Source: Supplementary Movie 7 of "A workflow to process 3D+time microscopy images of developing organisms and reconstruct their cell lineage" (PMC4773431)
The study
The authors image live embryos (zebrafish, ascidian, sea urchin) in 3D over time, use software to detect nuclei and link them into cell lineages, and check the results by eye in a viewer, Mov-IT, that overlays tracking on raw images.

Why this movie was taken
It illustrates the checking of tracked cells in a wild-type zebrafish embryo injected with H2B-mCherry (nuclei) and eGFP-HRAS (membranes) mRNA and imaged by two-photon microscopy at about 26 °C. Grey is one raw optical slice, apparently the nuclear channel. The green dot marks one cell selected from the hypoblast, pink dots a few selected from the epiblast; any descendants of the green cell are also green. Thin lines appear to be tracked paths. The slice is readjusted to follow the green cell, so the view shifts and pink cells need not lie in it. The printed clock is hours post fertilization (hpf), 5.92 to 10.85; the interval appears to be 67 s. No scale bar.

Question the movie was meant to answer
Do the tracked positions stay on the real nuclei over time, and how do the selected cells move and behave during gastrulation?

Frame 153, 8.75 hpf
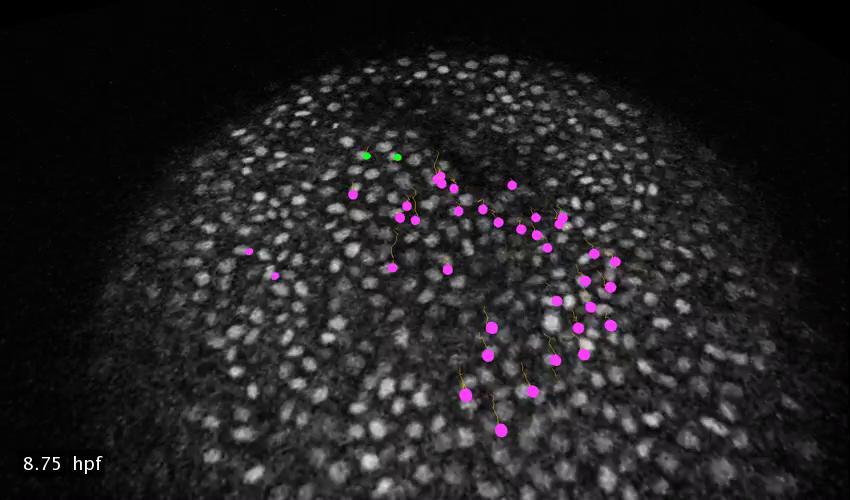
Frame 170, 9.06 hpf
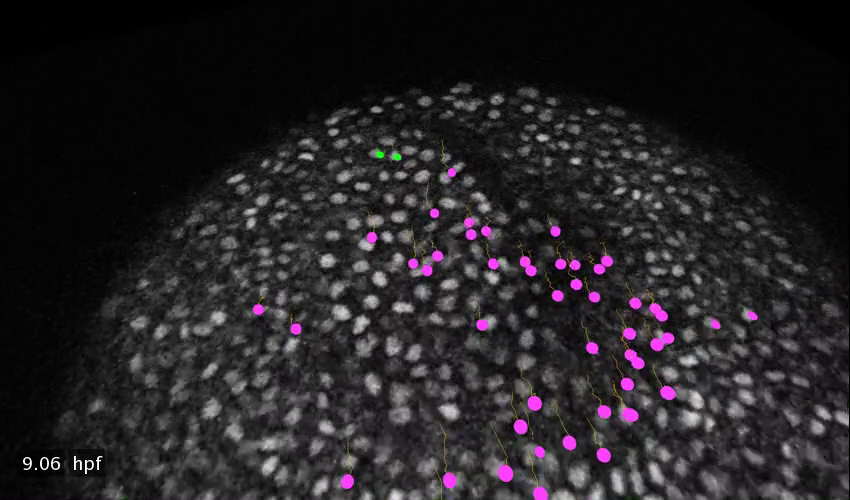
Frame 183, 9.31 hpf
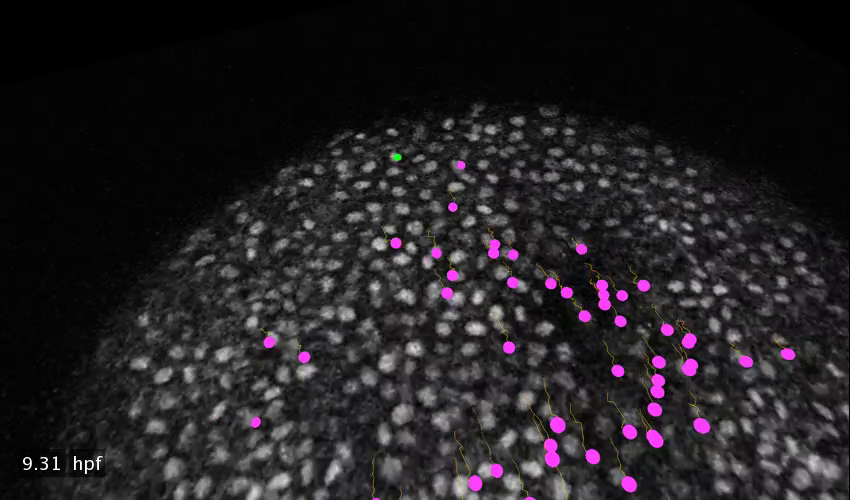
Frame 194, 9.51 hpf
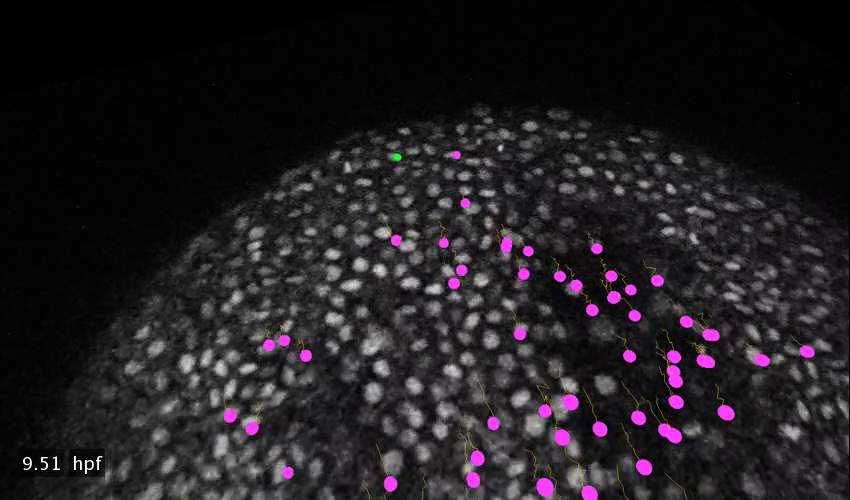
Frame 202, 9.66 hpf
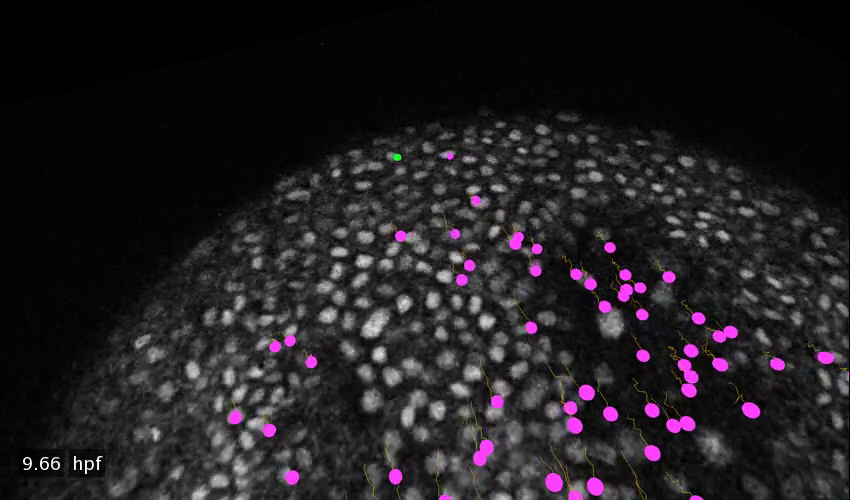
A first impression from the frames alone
Epiblast cells may speed up in the same direction as the hypoblast, apparently starting nearest the viewer. Seen: epiblast track lines are short or hardly visible at about 7.5-8.4 hpf. From about 8.6-8.75 hpf, long lines appear on markers nearest the viewer, and by about 9.2 hpf most of the group carries long, nearly parallel lines. In the view, cells at 9.7-10.1 hpf drift sideways and back in a direction these lines do not follow, so the lines are probably drawn in dataset coordinates rather than relative to the followed cell. Inference: if they show future path, as the forked hypoblast track suggests, the epiblast starts moving collectively in roughly the direction of the hypoblast. The end of outward sliding near 9.4 hpf would then come partly from a faster epiblast, not only a slower hypoblast as the notes propose. In other zebrafish work, friction from migrating mesendoderm influences overlying neurectoderm flow, so drag is a candidate. Perspective, or the display's track settings, could instead make near lines longer.

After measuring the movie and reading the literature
Fish outer layer joins inner layer's forward flow
In one zebrafish gastrula the outer cells beside the midline switch to moving forward with the inner cells at about 8.0-8.5 hours, tail side first, but much of that sudden start is shared with the whole field, including yolk nuclei, so a slow roll of the embryo is probably mixed in, and coupled flow of this kind is already published.

During zebrafish gastrulation the hypoblast migrates beneath the epiblast towards and past the animal pole. The first reader saw epiblast track lines lengthen from about 8.6 hpf, nearest the viewer first, and proposed that the epiblast starts to follow the hypoblast.

What could not be done comes first: no lineage file, no embryo-fixed landmark and no second embryo were available, and my own test of whether lines are past or future failed. The paper says they are future paths.

The lines do lengthen. Divided by marker radius they pass through a minimum at 8.2-8.3 hpf and peak near 9.3. Near markers lead in 17 of 18 frames between 8.4 and 8.7 hpf. Earlier lines exist too, pointing another way, so the cells change direction.

Supplementary Movie 4 shows the same embryo. All 32 grid cells beside the axis reverse to the hypoblast's direction between 7.90 and 9.24 hpf, posterior cells at about 8.0 and anterior at 8.5. Two counter-rotating vortices flank the midline. Shear against lateral tissue rises smoothly from 7.5 to 9.7 hpf. Supplementary Movie 11 shows the gap between the layers closing after 8.9 hpf.

Several measurements go against a sudden midline event. Between 8.13 and 9.24 hpf 136 of 150 grid cells shift the same way, 18 of 18 ventral and 23 of 26 lateral ones included; a rigid rotation fits 76% of that change but at most a third of later changes. With the best rotation removed, the flank barely accelerates (-0.25 to -0.32) and only 10 of 32 cells reverse, although that fit also removes real flow. Yolk-side nuclei in the raw Supplementary Movie 1 make the same shift. A slow roll of the embryo is the likely common part (inference); a joint drift of all layers is the alternative. Roll alone cannot explain opposite flow at midline and sides or the closing gap. Whether the epiblast truly speeds up or the hypoblast slows from 8.4 to 9.0 hpf is undecided once a roll is allowed.

So differential motion is seen in one embryo; its cause, including drag, is untested here. The source paper displays the flow in Movie 4 but the passages and figures examined do not describe it. PMC12227548 already reports vortices and a switch to anterior-directed forces at 8.5 hpf, with anterior flow lost when mesendoderm stalls. The finding is mostly ordinary. Its practical lesson is to remove whole-embryo motion before reading track lines.

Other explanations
(1) Perspective or marker size: mostly excluded; lines normalised by marker radius still rise and near cells lead in 17 of 18 frames, and Movie 4 shows posterior-first from another viewpoint in 32 of 32 flank cells. About 5%. (2) Past tracks or changed display length: not supported by the paper's text; lines shorten again after 9.5 hpf and lateral markers keep shorter lines in the same frames; my direct test failed. About 5%. (3) Whole-embryo roll alone: fits 76% of the change in 8.13-9.24 and is shared by ventral and lateral cells and yolk-side nuclei, so as contributor about 75%. As sole cause about 10%: it cannot produce opposite flow at midline and sides (+0.3 v -0.8 at 9.2-9.5), the growing shear, or the closing layer gap. (4) Common shift is biological, all layers including the yolk syncytial layer being drawn together, or a posteriorward neurectoderm flow ending: cannot be excluded; ventral cells moving +0.4 to +0.5, against epiboly, at 7.7-7.9 (23 of 26 down at 7.90) and the left-right asymmetric drift favour a roll. About 25%. (5) Hypoblast slowing alone closes the gap: in the dataset frame false for 8.45-9.04 hpf and true after 9.1; once a roll is allowed, not decidable for the first interval. Blue cells may include unselected hypoblast. (6) Convergence-extension within the neurectoderm rather than drag: not distinguishable here.

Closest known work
Nearest: PMC12227548 (opened in part), Nat Commun 2025: same stage and tissue; neurectoderm vortices either side of the midline at 8.5 hpf, opposing posterior and anterior midline flows, a fitted switch at about 8.5 hpf to two parallel anterior-directed forces, rear mesendoderm cells dragging neurectoderm anteriorly, rear mesendoderm speeding up, and only posterior flow at 8.5 hpf when dnRac1 cells stall mesendoderm. What is left as new here: only a posterior-to-anterior crossing time and a timed closing of the layer gap in one embryo, both uncorrected for roll or uncertain in attribution. PMC8481280 (opened in part): paired counter-rotating curl in the animal hemisphere from 8 hpf; no layer separation in the passages read. PMC4022452 (opened in part): neural plate and mesoderm converge at nearly equal speed at 10.5-11.5 hpf, neural movement slower in MZoep; later, and about convergence. The friction study cited as ref. 32 of PMC12227548 could not be opened.

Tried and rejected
Line vector against on-screen displacement, cell by cell: too few links (2-61), no verdict. Green cell's own line as reference: median length 0 in every window after frame 121. Yolk-side nuclei as fixed landmarks: tracked in raw Supp. Movie 1 (264 tracks of 25 frames or more); they move with the flow, so they show that the shift is shared but cannot define an embryo-fixed frame, and their identity as YSL is inferred from size and sparseness. Relative to them the flank epiblast shows no clear speed-up up to about 9.4 hpf (rough, different panels and scale). Rotation fit: power 0.72-0.76 for radii 230-500 px, so not dependent on the assumed radius. Validation of dot tracking against legend colour: r=0.70 over 2,509 grid-cell windows, intercept 0.35 um/min, moderate only. Scale bars were not used for speed.

